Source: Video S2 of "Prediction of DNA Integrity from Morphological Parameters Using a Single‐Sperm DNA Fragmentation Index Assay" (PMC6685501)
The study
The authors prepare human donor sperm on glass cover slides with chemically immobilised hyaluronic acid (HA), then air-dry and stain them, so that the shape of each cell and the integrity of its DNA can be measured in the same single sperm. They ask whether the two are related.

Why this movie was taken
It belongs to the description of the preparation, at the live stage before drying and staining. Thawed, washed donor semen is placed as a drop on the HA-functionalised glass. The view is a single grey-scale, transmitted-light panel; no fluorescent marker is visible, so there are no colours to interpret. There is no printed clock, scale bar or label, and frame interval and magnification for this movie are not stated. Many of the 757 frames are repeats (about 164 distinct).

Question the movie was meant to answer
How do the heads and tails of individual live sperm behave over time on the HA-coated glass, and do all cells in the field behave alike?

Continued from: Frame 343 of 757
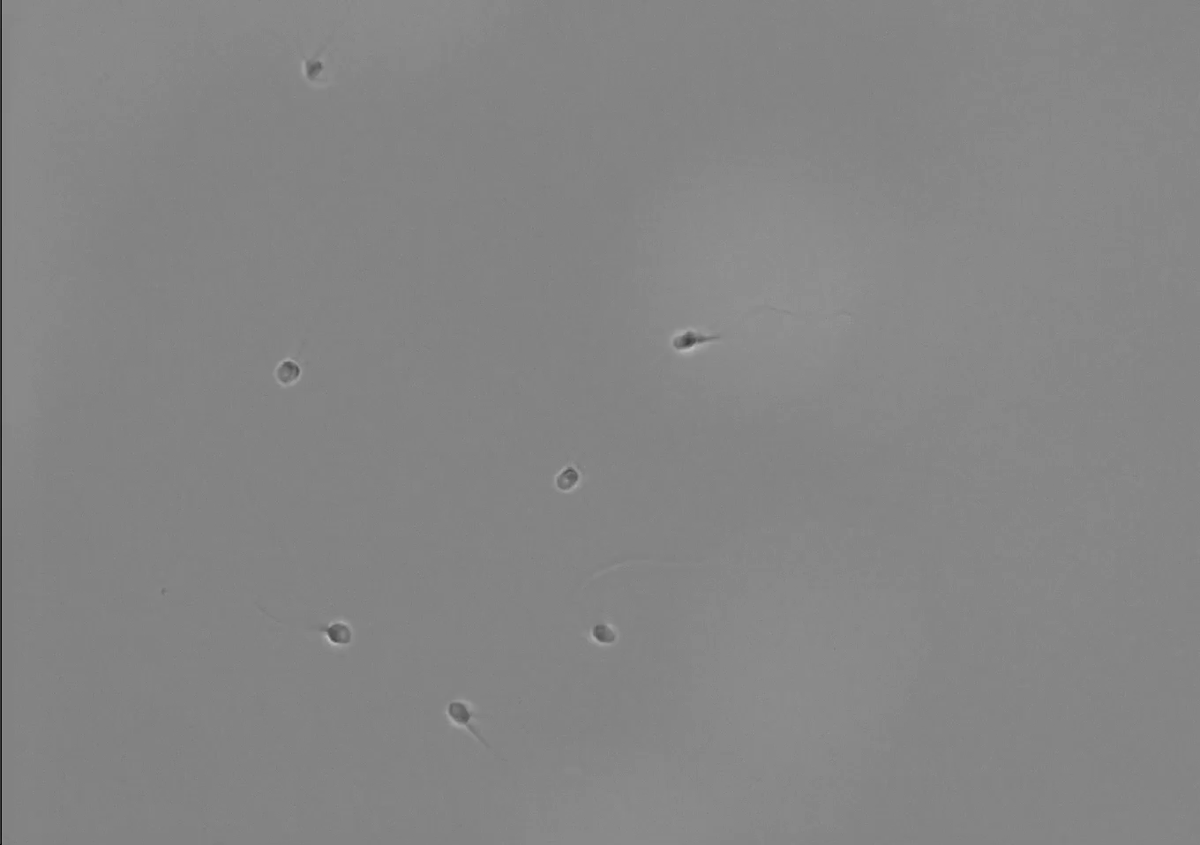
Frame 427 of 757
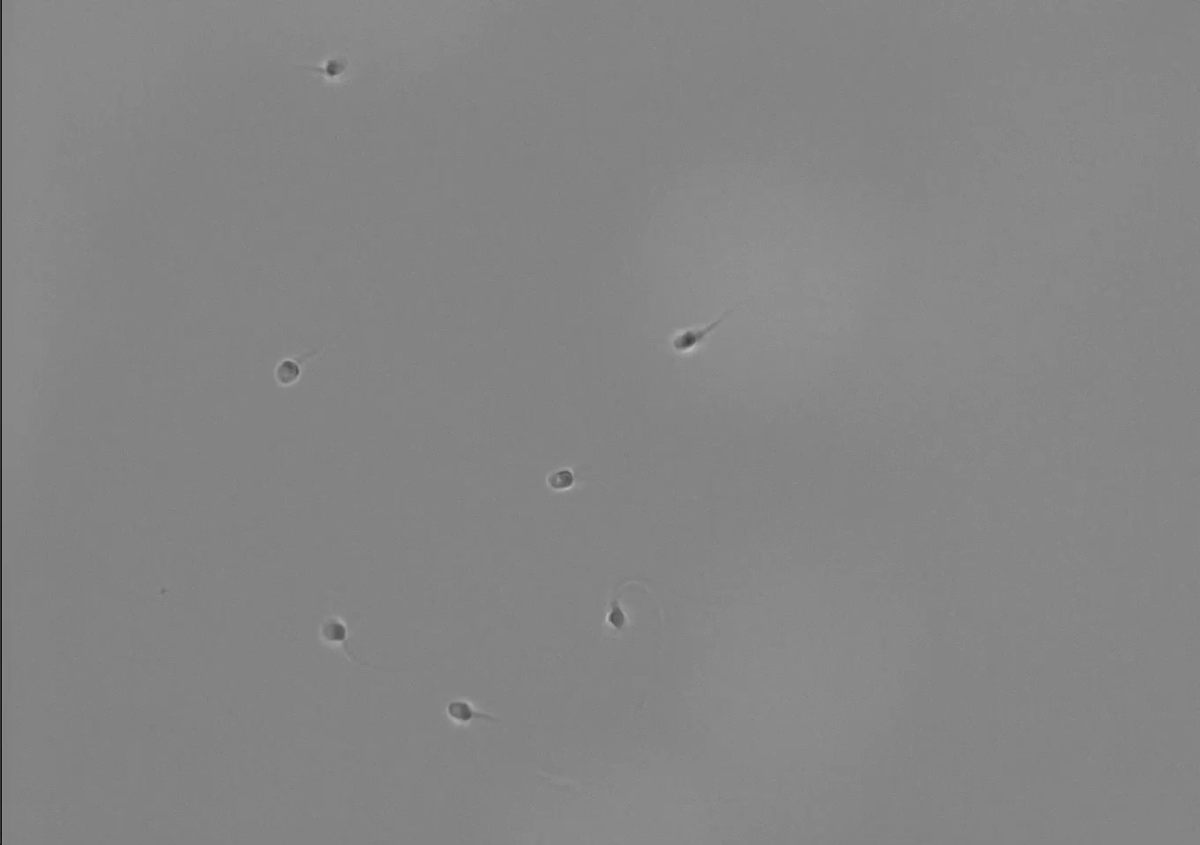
The freed sperm has regained a hold, and it now circles on it. Its head stays sharp in every view and no longer jumps; it follows a curved path about a head length across, ending less than a head length from where it began. The far part of its flagellum goes one way round, from above the head, past its left flank and below, to the right and above again, about a full turn anticlockwise, while the head alternates between oval and tapered. Probably a few re-formed contacts, or one on the neck or tail, let it roll and circle without letting go. Whether they involve HA cannot be seen.

The uppermost cell combines turning and slipping in the same sense. Its tail swings in one direction, from above the head to its left flank, as the head creeps steadily by most of a head length, ending with the tail trailing.

The lower-left cell turns by another half circle or more, from tail on the left, through below, to the right, around a fixed head centre. The central head rotates modestly, while the tapered, left-hand and bottom heads stay anchored as their tails beat.

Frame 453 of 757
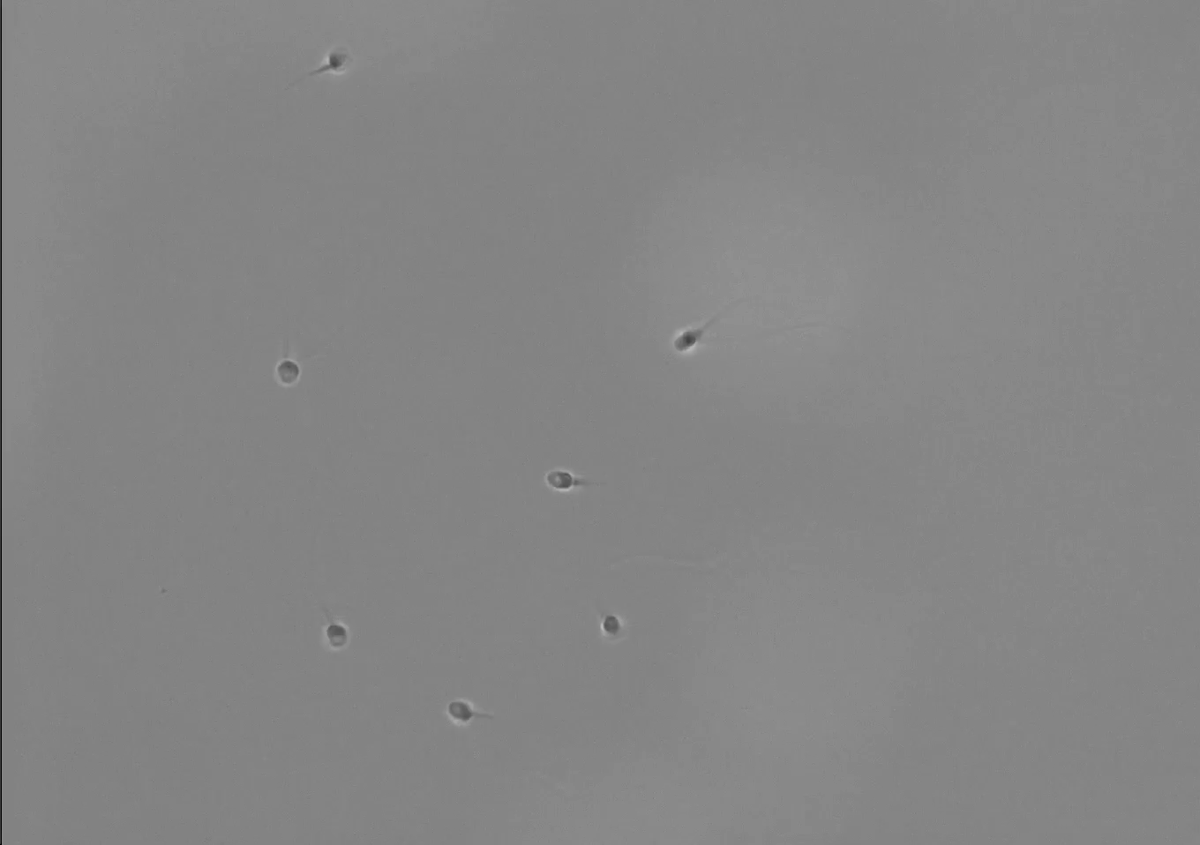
The regained hold on the freed sperm survives further strong bending. Its head stays in focus and shifts by only about half a length while it alternates between tapered and oval profiles, so it still rolls or tilts on its attachment. At the end its neck points up and away from the tapered cell, yet a faint distal filament lies above and to the other side, so the flagellum probably loops back over the head. Its bonds thus resist pulling but allow rotation.

The uppermost cell slips less than half a head length, away from its tail, which now holds a steadier direction; thrust rather than torque dominates. The lower-left tail wavers, but the cell still turns: the dark rear of its head goes from the right side to the top and its tail base follows, roughly a right angle in the same anticlockwise sense. Fast swings of the tail therefore ride on a slower turn of the whole cell.

The tapered and bottom cells stay anchored. Both briefly show doubled tails, supporting two beat phases captured together. The central head rocks and returns, and the left-hand tail swings modestly.

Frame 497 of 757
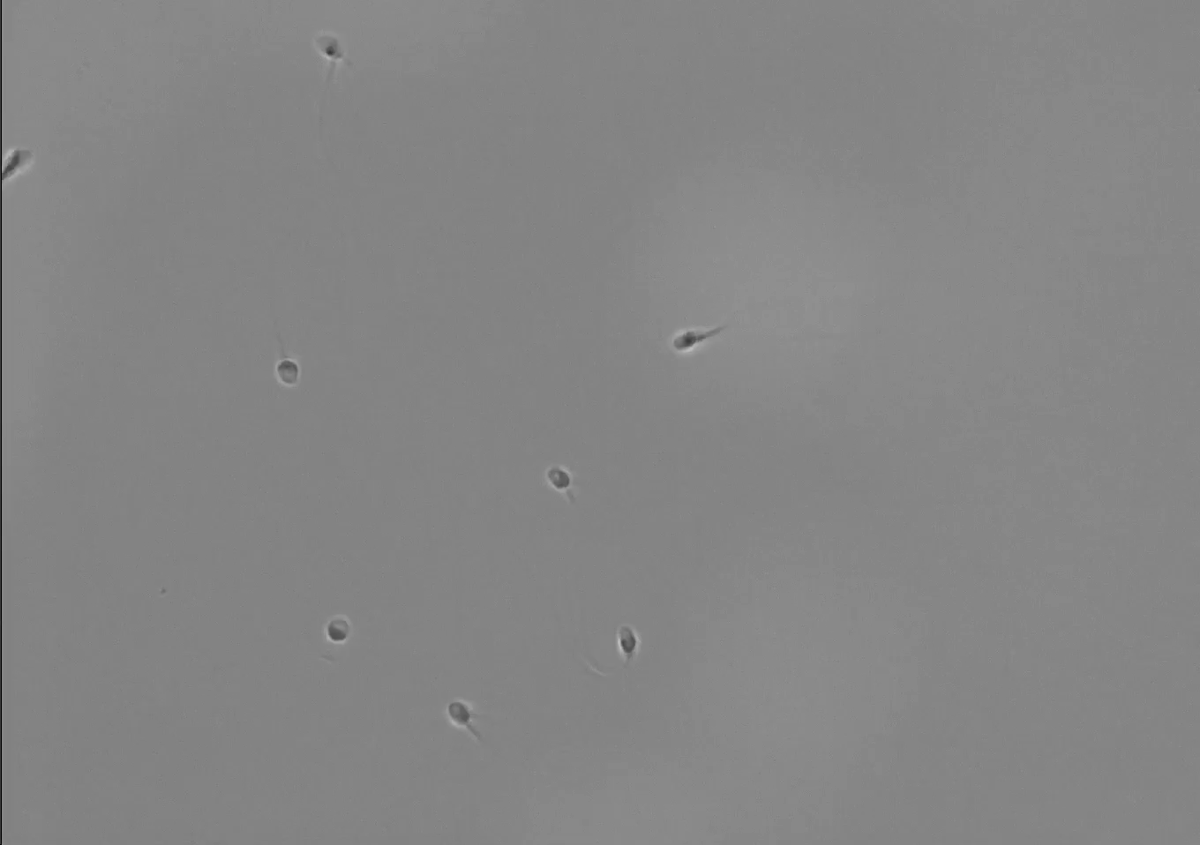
An eighth cell, probably an unattached sperm, enters from the left, above the left-hand cell. Its body advances by roughly one and a half to two head lengths, roughly along its own axis, while its neighbours stay put. That fits swimming better than a shared current, though the entry is too brief to exclude drift.

The freed sperm keeps circling on its loose hold: its head stays in focus as it creeps about one head length and goes from oval to tapered. Its far flagellum sweeps one way, from above the head, round the flank facing the lower-left cell, to below it, and its neck ends pointing down. Asymmetric beating on a slipping, rotatable contact probably drives this anticlockwise half turn.

The lower-left cell turns in the same sense by well over a right angle, its tail passing from above, to the left, to below a fixed head. The central cell turns the opposite way: its head pivots clockwise by about half a right angle, more than its earlier rocking. Neighbours turning in opposite senses are unlikely to be driven by one swirl of fluid. The uppermost cell slips about half a length and also turns anticlockwise, while the tapered, bottom and left-hand heads remain anchored.

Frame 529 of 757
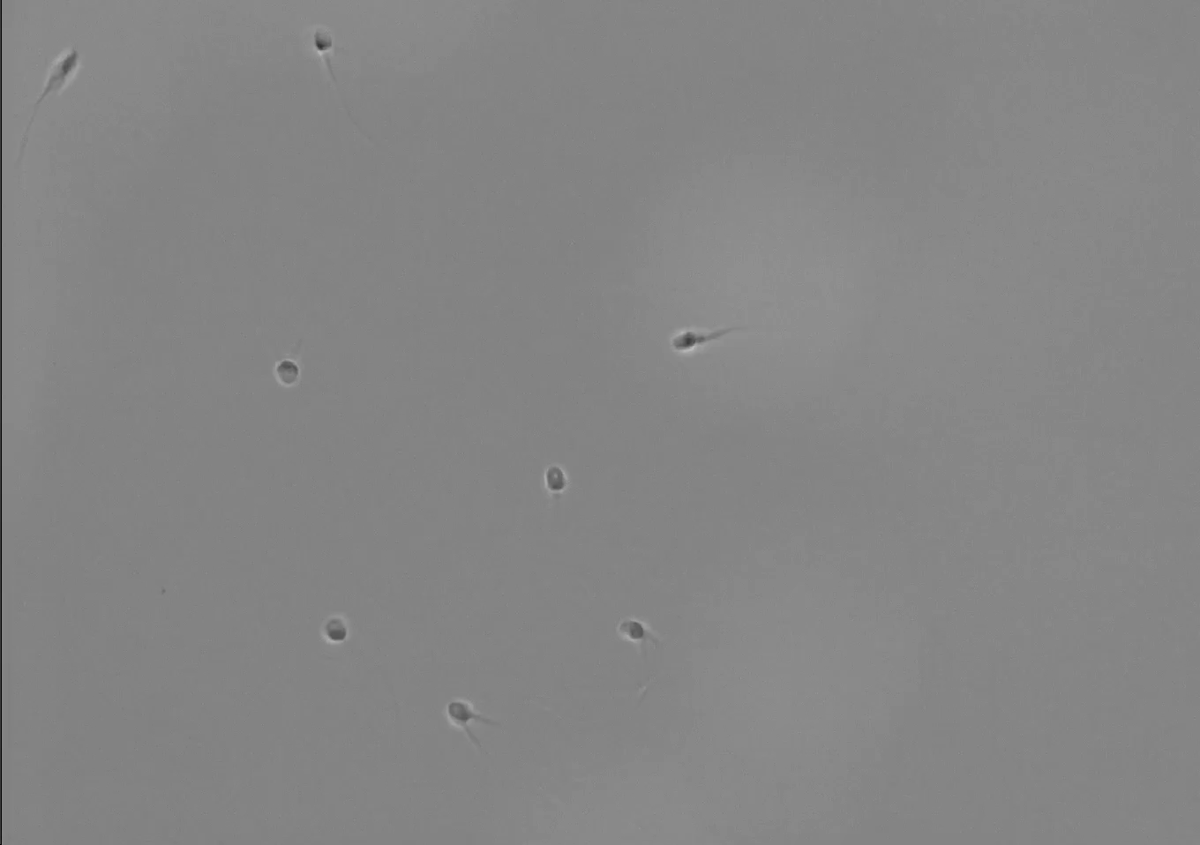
The newcomer behaves as a free swimmer, so this field now holds an unattached sperm as well as tethered ones. It advances head-first through every view, covering roughly four head lengths along a gently curved path with its long flagellum trailing, and passes between two anchored cells that do not move with it. Drift is therefore much less likely than it was. Its head changes between a broad and a narrow profile, probably because it rolls as it swims; in other work, free human sperm roll about their long axis. It has not been captured here, perhaps because it travels above the HA surface or binds it poorly.

The freed sperm keeps its loose, turning hold: its head moves a little over half a length as its far flagellum passes from its lower left to below. The lower-left cell's turn slows; its tail swings to the left and back below, while the dark rear of its head edges slightly onward. The central head turns further clockwise, by nearly half a right angle, so that its tail base now points down. The uppermost cell slips about half a length away from its tail. The tapered, left-hand and bottom heads stay anchored while their flagella beat.

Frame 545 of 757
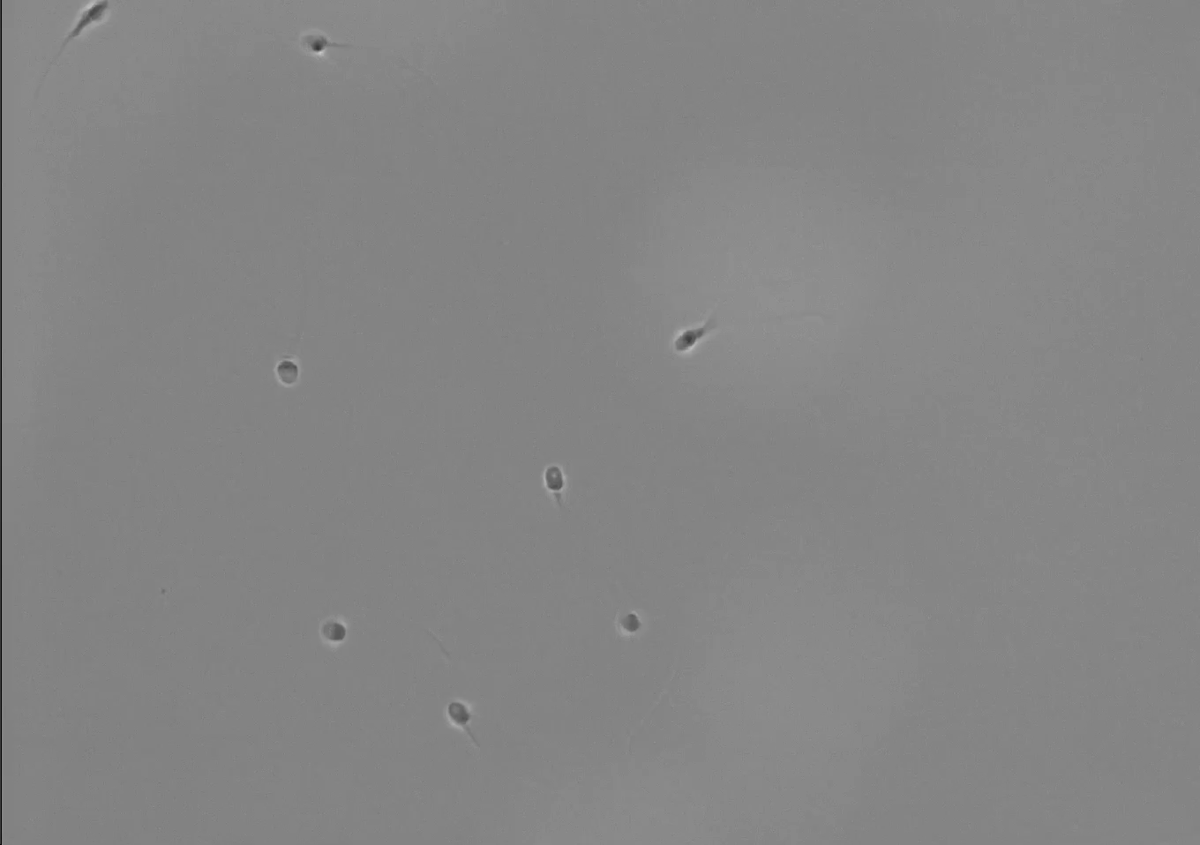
The free sperm keeps swimming unaided and is now leaving the field. It advances head-first in every view, by about two head lengths, with its flagellum trailing and its nearest neighbours not carried along. It has crossed the HA surface without visibly being caught, though this alone cannot show whether it fails to bind HA or simply swims above it.

The uppermost cell's tail swings from below the head to its flank, by well over half a right angle, while the head slips slightly away from it, so torque and thrust both still work on its loose hold. The tapered cell's head stays put but turns modestly as its tail sweeps; its neck ends angled away from a distal flagellum running in another direction, as a travelling bend would produce.

The lower-left cell speeds up its spin again: the dark rear of its head goes from below to the right, about a right angle anticlockwise, without travel. On the way its flagellum twice appears as a long curve toward the bottom cell, once S-shaped. The freed sperm shifts by less than half a length, so its hold lasts. The central head rocks and returns, and the left-hand and bottom heads remain anchored.

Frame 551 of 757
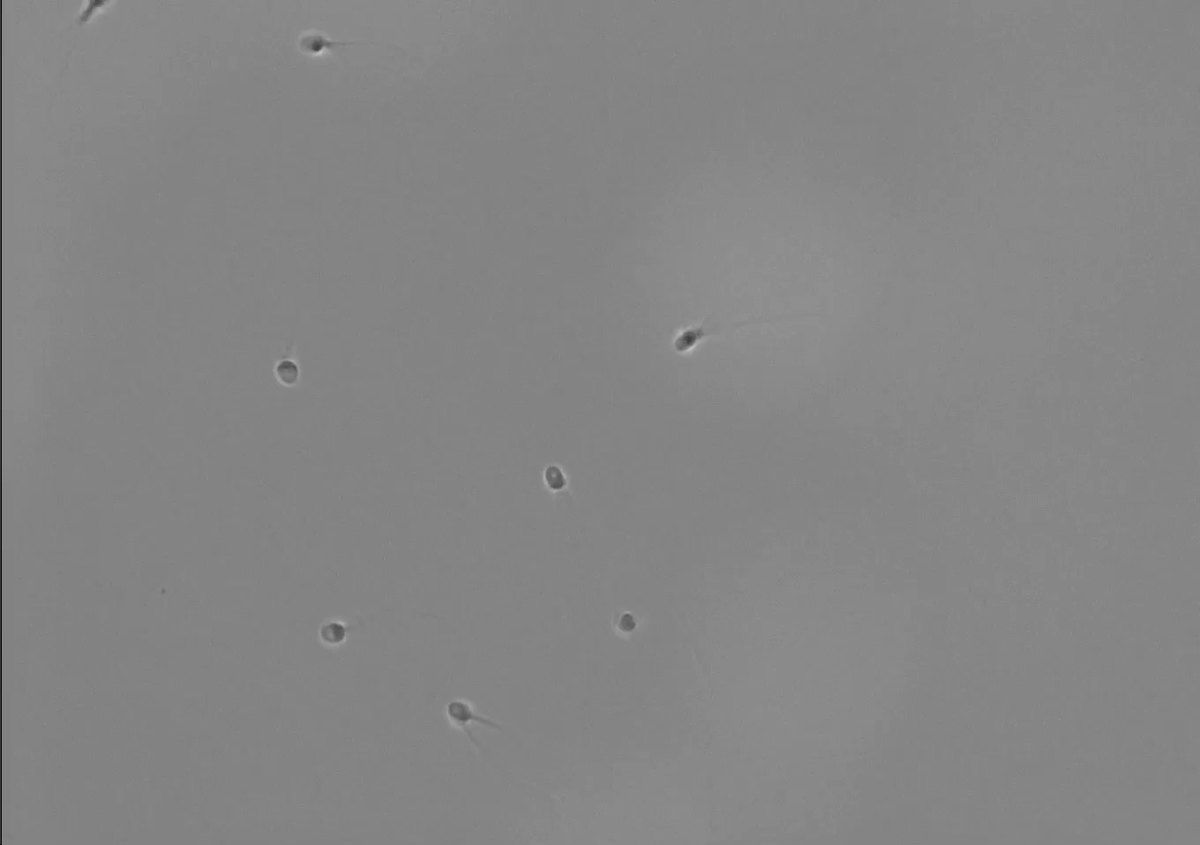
The free sperm completes its crossing of the HA surface without being caught. Its head has passed out of view and only its neck and faint trailing flagellum remain inside the field. Progress was head-first to the end, which again fits propulsion by its own flagellum rather than drift.

The seven held cells keep beating around nearly fixed heads. The bottom cell's tail looks forked again: one faint branch lies close to where its single tail just was, and a stronger one has swung toward the flank. This strongly favours two phases of one beat captured together over a second flagellum.

The tapered cell's sharp angle between neck and distal flagellum has largely smoothed out, as expected if the bend has travelled on, although a faint double edge remains near the neck. The central head rocks slightly as its tail shifts. The freed sperm and the uppermost cell move only marginally, so their loose holds persist.

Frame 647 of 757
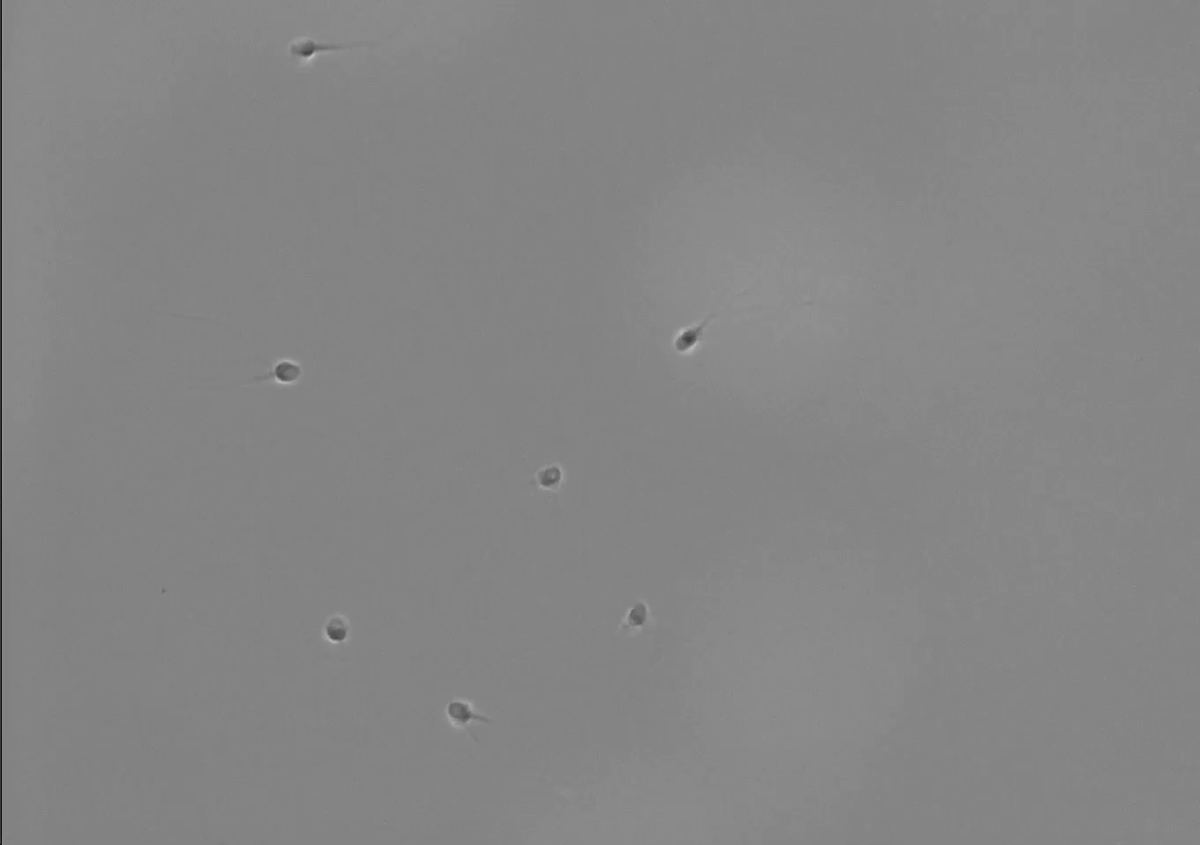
The held sperm now differ mainly in how far their flagella can turn them. The lower-left cell turns most for its travel: its rear and tail base pass from the right, over the top and the left flank, to below, clearly more than half a turn anticlockwise about a fixed centre. The left-hand cell, mostly anchored in recent intervals, pivots the same way by more than a right angle. Its tail moves from above the head to the side away from the central cell, wavering on the way, while the head stays in place. The central head turns clockwise well beyond rocking, its tail base shifting from one lower flank to the other. Opposite senses make a shared swirl of fluid unlikely; each probably turns by its own beat on a small contact that permits rotation.

The uppermost cell slips another half head length away from its tail, which swings to and fro, so net thrust explains the creep better than a steady turn. The freed sperm circles loosely within about a head length, its far flagellum passing from the right, over the head and the left flank, to below. The tapered and bottom heads hardly move, even as the tapered cell's tail sweeps. The swimmer has gone, and no held cell has detached.

